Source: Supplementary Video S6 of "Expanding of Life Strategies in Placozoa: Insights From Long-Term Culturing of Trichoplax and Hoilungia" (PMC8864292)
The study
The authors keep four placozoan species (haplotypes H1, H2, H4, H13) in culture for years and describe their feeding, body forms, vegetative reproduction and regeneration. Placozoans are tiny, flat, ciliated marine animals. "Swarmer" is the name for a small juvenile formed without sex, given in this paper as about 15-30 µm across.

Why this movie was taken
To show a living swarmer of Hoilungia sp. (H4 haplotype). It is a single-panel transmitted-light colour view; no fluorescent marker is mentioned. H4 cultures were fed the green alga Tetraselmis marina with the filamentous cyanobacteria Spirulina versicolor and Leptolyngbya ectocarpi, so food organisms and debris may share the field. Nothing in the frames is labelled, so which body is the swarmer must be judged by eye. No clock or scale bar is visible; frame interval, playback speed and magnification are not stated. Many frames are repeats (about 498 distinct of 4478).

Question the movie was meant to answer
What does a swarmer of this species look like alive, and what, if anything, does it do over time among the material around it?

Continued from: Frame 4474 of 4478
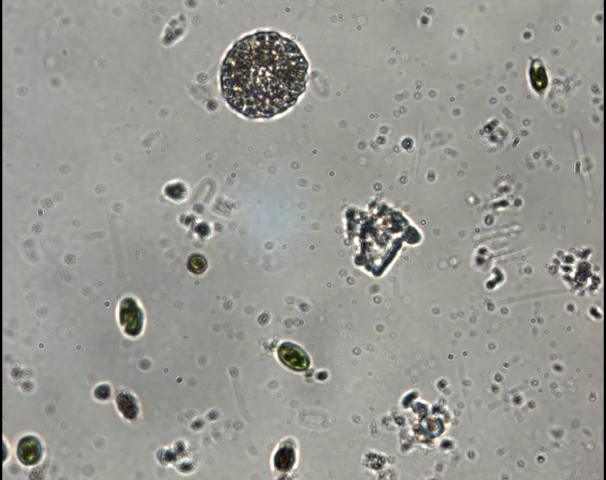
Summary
The swarmer candidate is a soft, granule-packed body that propels and steers itself, probably with cilia, though none are resolved. It folds briefly (around frame 49), leaves a debris clump and reaches a dying alga by frame 370, swims off by 829, makes a U-turn by 1297 and partly covers the alga at 1576. From 1617 to about 1820 its margin dents repeatedly against the alga; by 2062 it is round again and the alga has reappeared. It crosses a cyanobacterial filament by 2629 and is out of view by about 2880. The observer then moves the stage and finds a matching body at 3286–3304. Shared landmarks place it about three body diameters from the exit point, a distance its earlier pace would cover in the time, so it is probably the same individual, though it was not followed. It passes an alga, skirts another clump by 4042 without pausing, and by 4474 has turned through about 120 degrees, back beside the first field. The first alga still has its wall and contents at 3241. The filaments glide independently, and slim cells, probably ciliates, swim nearby at frames 1–313 and again from 3304. Without a clock, and with repeated frames, true speeds are unknown.

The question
The movie answers this partly. It shows the candidate's living appearance clearly: oval in frame 1, round with a ring of bright inclusions in 1576 and 3664, and scalloped in 4474. At about 2.3 to 2.5 times an algal length, it is near or slightly above the stated swarmer size, if the algae are 12–16 µm. Its behaviour is also clear: it swims at uneven pace, with near stops mainly in the first field, steers, deforms and moves past potential food (frames 1–2880 and 3286–4474). Feeding is not shown; slight external digestion would be invisible. Cilia, cell borders and epithelia are unresolved, and ciliates share the field, so placozoan identity rests mainly on the caption. Video S5, with the same caption, shows a similar granular body that also dents beside algae.

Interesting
First, the dying alga turned across a visible gap and briefly trailed the body (frames 800–1460), while most debris held still. Ciliary flow or a mucus strand could couple them. I am fairly sure of the motion, not of its cause. Tracer beads would map flow; a lectin stain could reveal mucus.

Second, the body folded at the start with no alga at the fold (about 41–57), dented against the alga with its apparent area about a fifth smaller (1617–1820), and later showed a scalloped rim (4474). The first fold favours contraction over mere yielding; the scallops may be surface cells bulging around inclusions. Confidence is high for softness, moderate for contraction, low for cell structure. Membrane and nuclear dyes with confocal imaging would test cell structure, and genotyping the same body would settle its identity.

Third, the shorter filament bowed against an alga (982), then sprang straight and kept gliding (1297); its rear end hardly slowed while it bowed. It probably pushes along much of its length against an elastic cell chain. In other species, filaments that glide into obstacles buckle in the same way, and this has been used to measure their force; those data speak against slime extrusion as the motor [PMC11178357]. I am confident of the bending. The same test could be made here.

